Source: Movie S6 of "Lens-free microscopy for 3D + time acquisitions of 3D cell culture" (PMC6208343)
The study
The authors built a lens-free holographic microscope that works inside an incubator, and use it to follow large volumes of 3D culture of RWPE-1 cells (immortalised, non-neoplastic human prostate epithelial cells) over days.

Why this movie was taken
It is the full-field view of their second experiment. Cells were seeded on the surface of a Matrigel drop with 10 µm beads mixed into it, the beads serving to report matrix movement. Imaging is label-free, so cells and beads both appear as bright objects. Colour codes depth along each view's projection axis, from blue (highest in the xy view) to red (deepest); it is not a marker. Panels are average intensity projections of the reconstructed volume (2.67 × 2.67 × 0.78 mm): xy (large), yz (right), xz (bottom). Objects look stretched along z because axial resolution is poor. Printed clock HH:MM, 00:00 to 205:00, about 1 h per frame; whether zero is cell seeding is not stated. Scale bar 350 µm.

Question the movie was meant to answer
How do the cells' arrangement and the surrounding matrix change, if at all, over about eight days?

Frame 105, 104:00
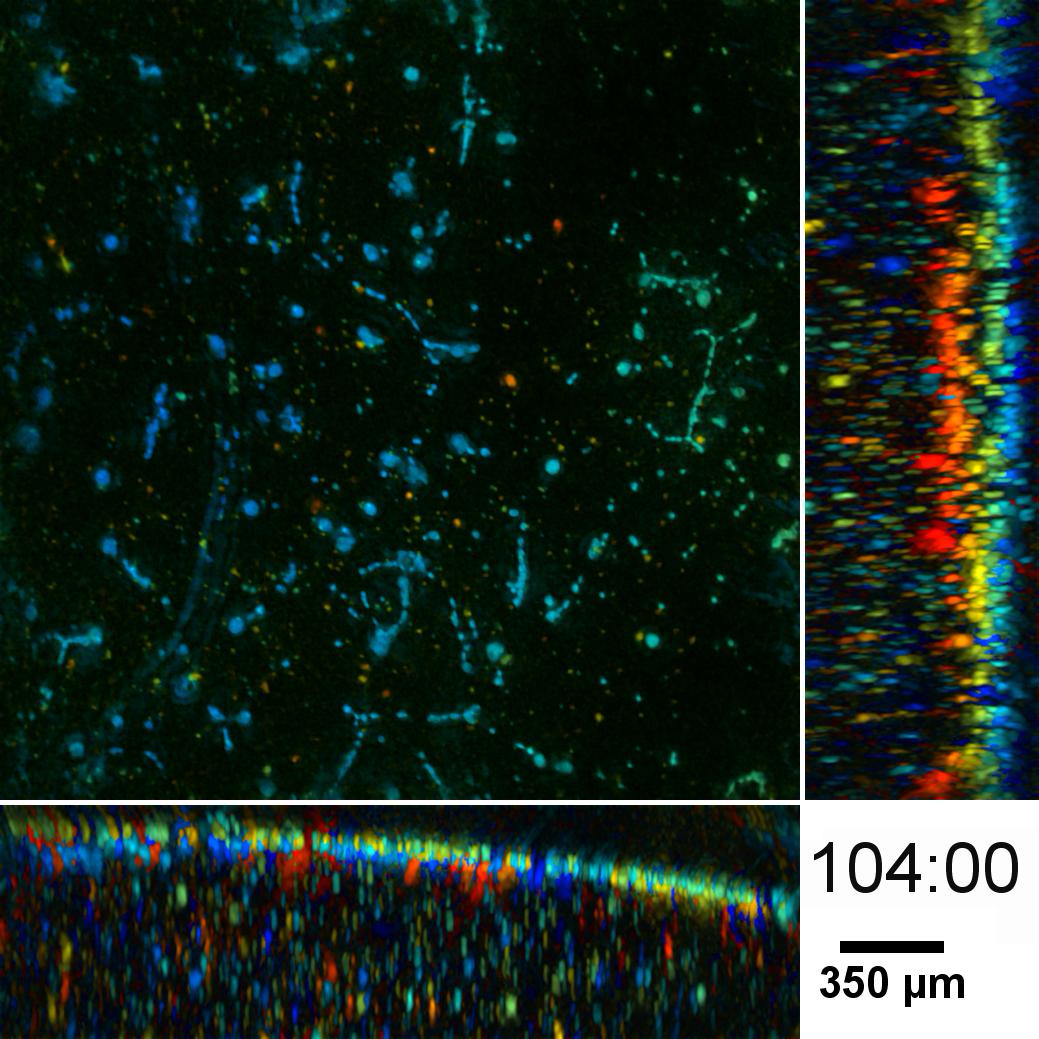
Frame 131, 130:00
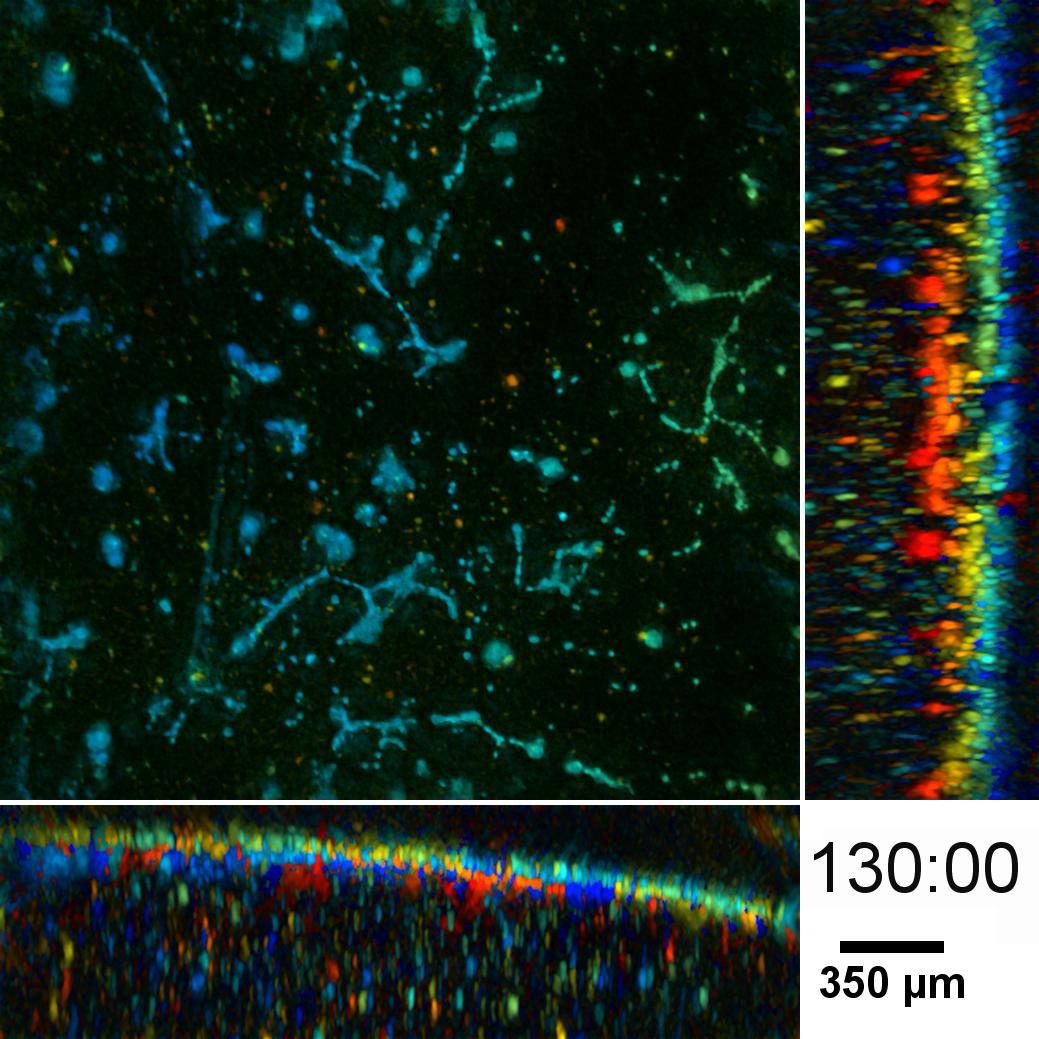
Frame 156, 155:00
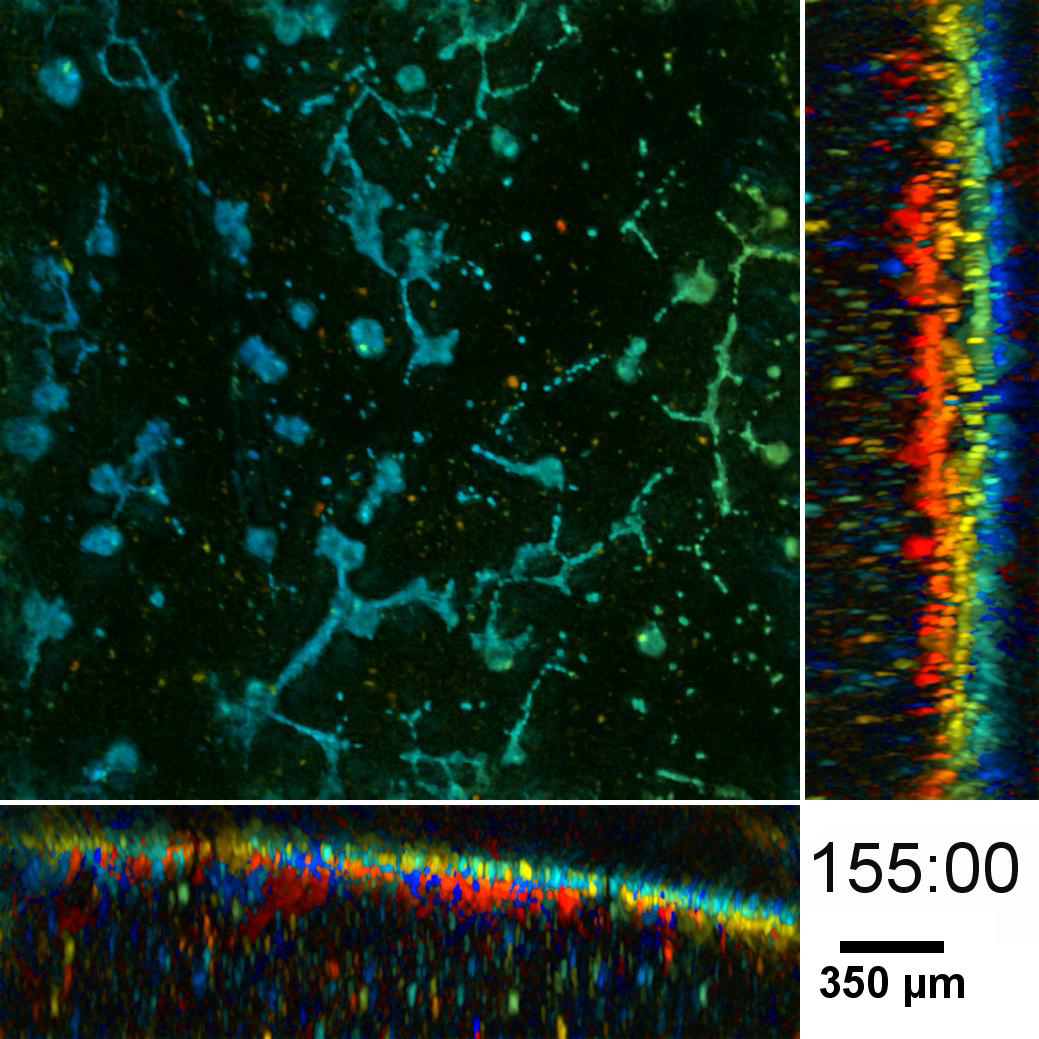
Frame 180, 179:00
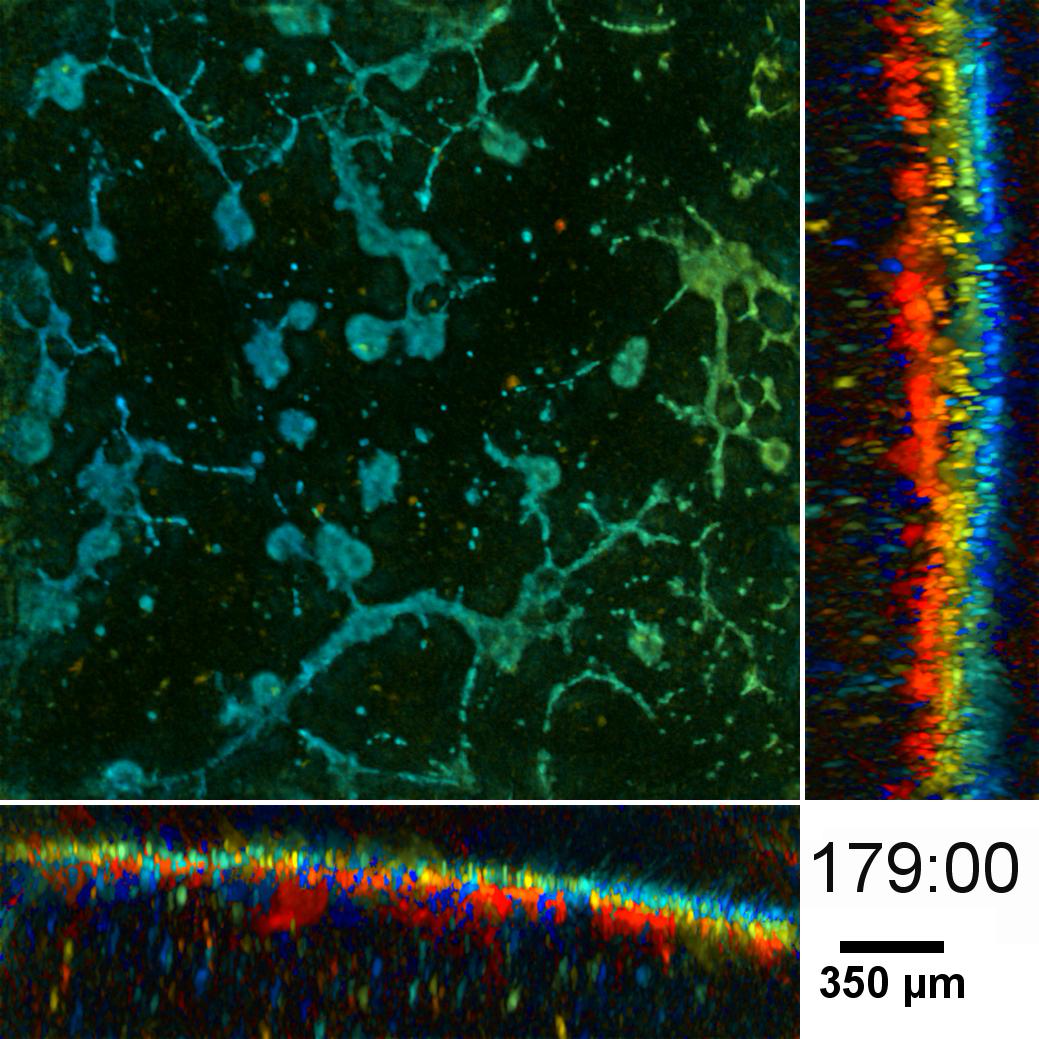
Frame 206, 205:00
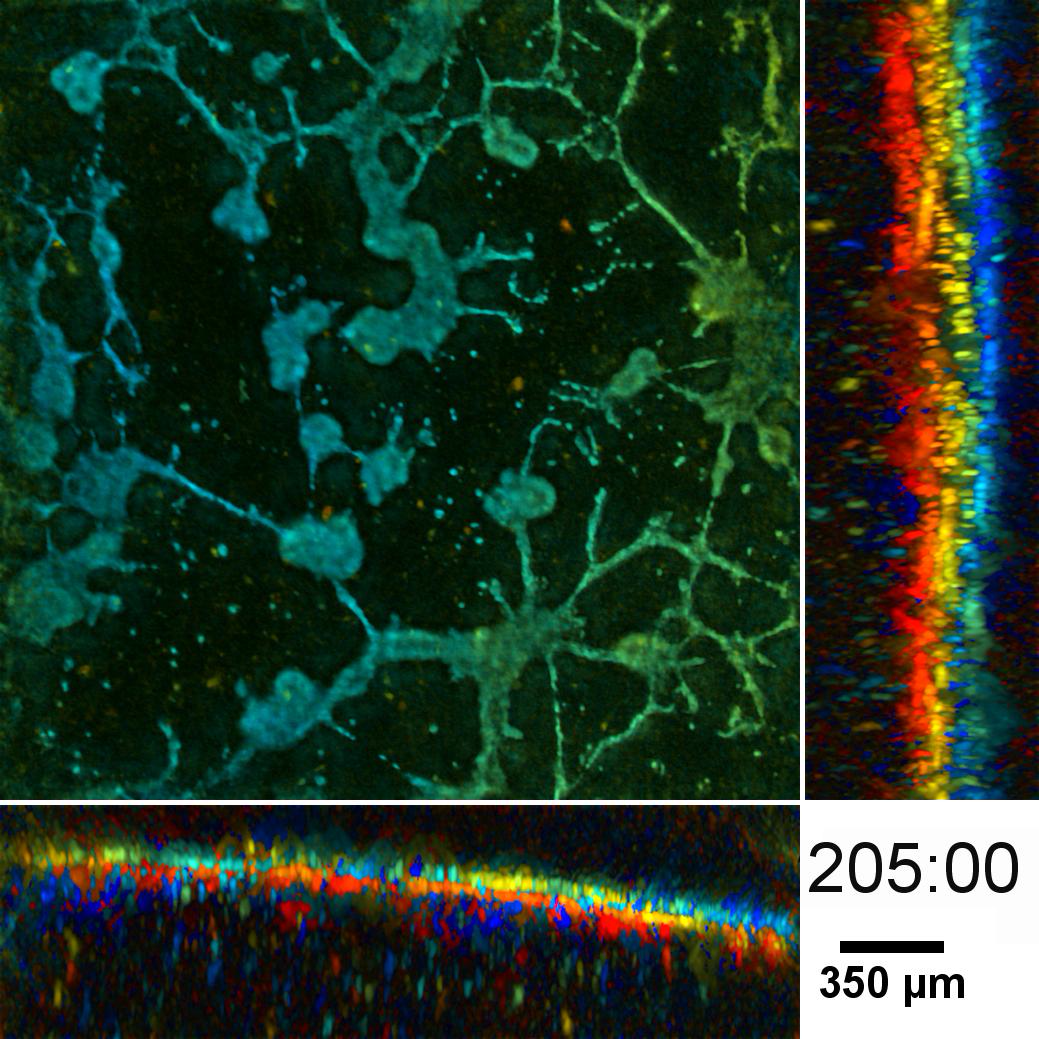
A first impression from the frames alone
A failed bridge is rebuilt along nearly the same bent path about a day later. Seen: around frame 165 a thin beaded chain runs from the central branch into the gap, then turns down with a Y-like bend. By frame 170 it is mostly fragments. By frames 182-188 a strand with nearly the same bend and descending arm is back, and it thickens into a lasting arm. Established: cells can leave aligned or strained matrix, or deposited matrix, that guides later cells. Inference: the first chain may have left a track in the gel. Surviving fragments that act as seeds, or fixed end points, could give the same geometry without matrix memory.

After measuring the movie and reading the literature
A cell bridge flickers, then settles, never emptied
One bridge of prostate cells connects and breaks five times in about 30 hours before it lasts, but cells remain along most of its route throughout, so its return on a similar line does not show that the gel remembers the path.

Said first: no cells were removed or tracked and no matrix was stained, so the cause of this bridge's return is untested.

Prostate epithelial cells on Matrigel move as loose trains, and some trains become lasting branches. The first reader saw one train bridge a gap near frame 165, break up by 170 and return by 182-188 on nearly the same bent path, and asked whether the gel had kept a track.

Hour by hour, the event is real but different in kind. The central branch and the bend are joined in 5 brief episodes (frames 152, 160, 163-165, 173, 177-178), then lastingly from 181; a chain already crosses the bend at 130-132. The longest break after 152 is 7 h, not a day. One of two arms returns closely: the horizontal arm within 10 µm on average, the descending arm 27 µm off and up to 58 µm. Against random bridges with the same ends, overlap is borderline, p=0.037-0.057.

The decisive point is whether the path was ever empty. Three of its four pieces were never clear of cells for more than 1 h in frames 149-189. The fourth emptied for up to 10 h, and the later arm took another line.

Across the field, I compared emptied chain lines with control lines equally empty and equally far from cells. Later re-entry is slightly higher after 1-3 h (at 3 h +0.025, CI 0.009 to 0.044, 217 segments), uncertain after 4 h, absent after 6 h (+0.004, CI -0.014 to 0.022, 137 segments). The test would have caught an effect in 10% of segments 95% of the time at 6 h, but only about half the time or less at 8-10 h. Even at 3 h, segments above and below controls are nearly equal in number (92 and 86). S1, an independent culture, shows the short-gap excess without distance matching. One movie speaks the other way: in S7 a path looks reused after a long gap, though its early crossing lies partly to the side.

The best account is traffic on a route that still holds cells; that these cells seed each reconnection is inferred. Pinning on a bead under the bend has no support across the field.

The source paper already reports cells reusing a path in both directions before a branch forms (Fig. 5). Long-lived footprints are shown for other epithelial cells on printed surfaces. What is new here is small: one bridge's episodes and a brief re-entry preference of unknown cause. The needed experiment is to clear a route of all cells for more than 6 h and see whether newcomers take it.

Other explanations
1. Lasting matrix memory (the first reader's inference): about 10%. For: horizontal overlap; p=0.037-0.057; deposited footprints known in MDCK and Caco2 cells. Against: 3 of 4 path pieces were not emptied and the emptied one was not retraced; no field-wide excess after 6 h. A rare or local effect, below about 10% of segments, is not excluded.

2. Short-lived track (up to about 3 h): about 30% as a contributor, compatible with the best explanation. For: excess at 1-3 h survives matching for distance to cells and appears in S1. Against: distance matching halves the 1 h excess (0.080 to 0.036-0.038); at 3 h no majority of segments shows it (92 of 217 above controls, 86 below, the rest tied); the same cells may return along their own line without any trace in the gel.

3. Corner pinned on a 10 µm bead: about 5%. For: an orange-yellow spot, probably a bead, lies under the bend in projection from frame 60 on; chance of a bead within 3 px of a given point about 1%. Against: its colour puts it deeper than the cells; cells are not enriched over beads (134-237 beads per time point; e.g. 0.061 at beads against 0.080-0.091 around them), though that detector is biased against beads hidden by cells.

4. Artefact: under 3%. Deep objects register to 0-1 px over frames 161-188 in the wider box around the site; the smaller box correlates poorly late on. The ridge detector reads 0.00 on the path at 125-129, so beads alone do not trigger it.

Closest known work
Nearest: PMC6208343 (source; opened). Same culture, reports repeated use of a path before a lasting branch. What is left as new is only the connect-and-break record of one bridge and the re-entry time course.

PMC8257581 (opened at passages): MDCK, Caco2 and RPE1 cells on micropatterned surfaces; long-lived footprints (fibronectin, laminin) steer later movement, shown on surfaces from which the first cells were removed. Same idea as the first reader's inference; differs in isolated cells on printed fibronectin and in having the removal this movie lacks.

PMC10198726 (opened at passages): neural crest leaders turn punctate fibronectin into a scaffold for trailing cells; embryo and model, no broken bridge re-forming.

PMC6863948 (opened at passages): after 30 days of inhibition, partly regressed vessels that still hold cells reactivate while emptied sleeves are not reused; similar in logic, other tissue and time scale.

PMC10431708 (abstract opening only): fibroblast-deposited membrane tracks guide cancer cells, called a spatial memory.

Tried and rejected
Empty-path reading: rejected for 3 of 4 path pieces. Gel drift as cause of the lower arm's new course: too small. Field test versions: without drift correction (excess at 3 h, none at 6 h); drift-corrected with parallel controls, which overstated the effect and gave significance at 4 h (+0.027); matched for distance to cells, deduplicated, with planted effect, which removed the 4 h result (this version has no drift correction, so slow drift could blur a long memory, though a check with it also finds none at 6 h). Bead pinning: suggestive at this bend, no support across the field. S7 kymograph: crossings at about 57 and 66-72 h, then the lower half stays largely empty until about 93 h before filling. This long gap followed by reuse goes against my reading, but the early crossing is also on a line 45 px to the side and drift was not corrected, so it decides nothing. First script failed on a missing module.

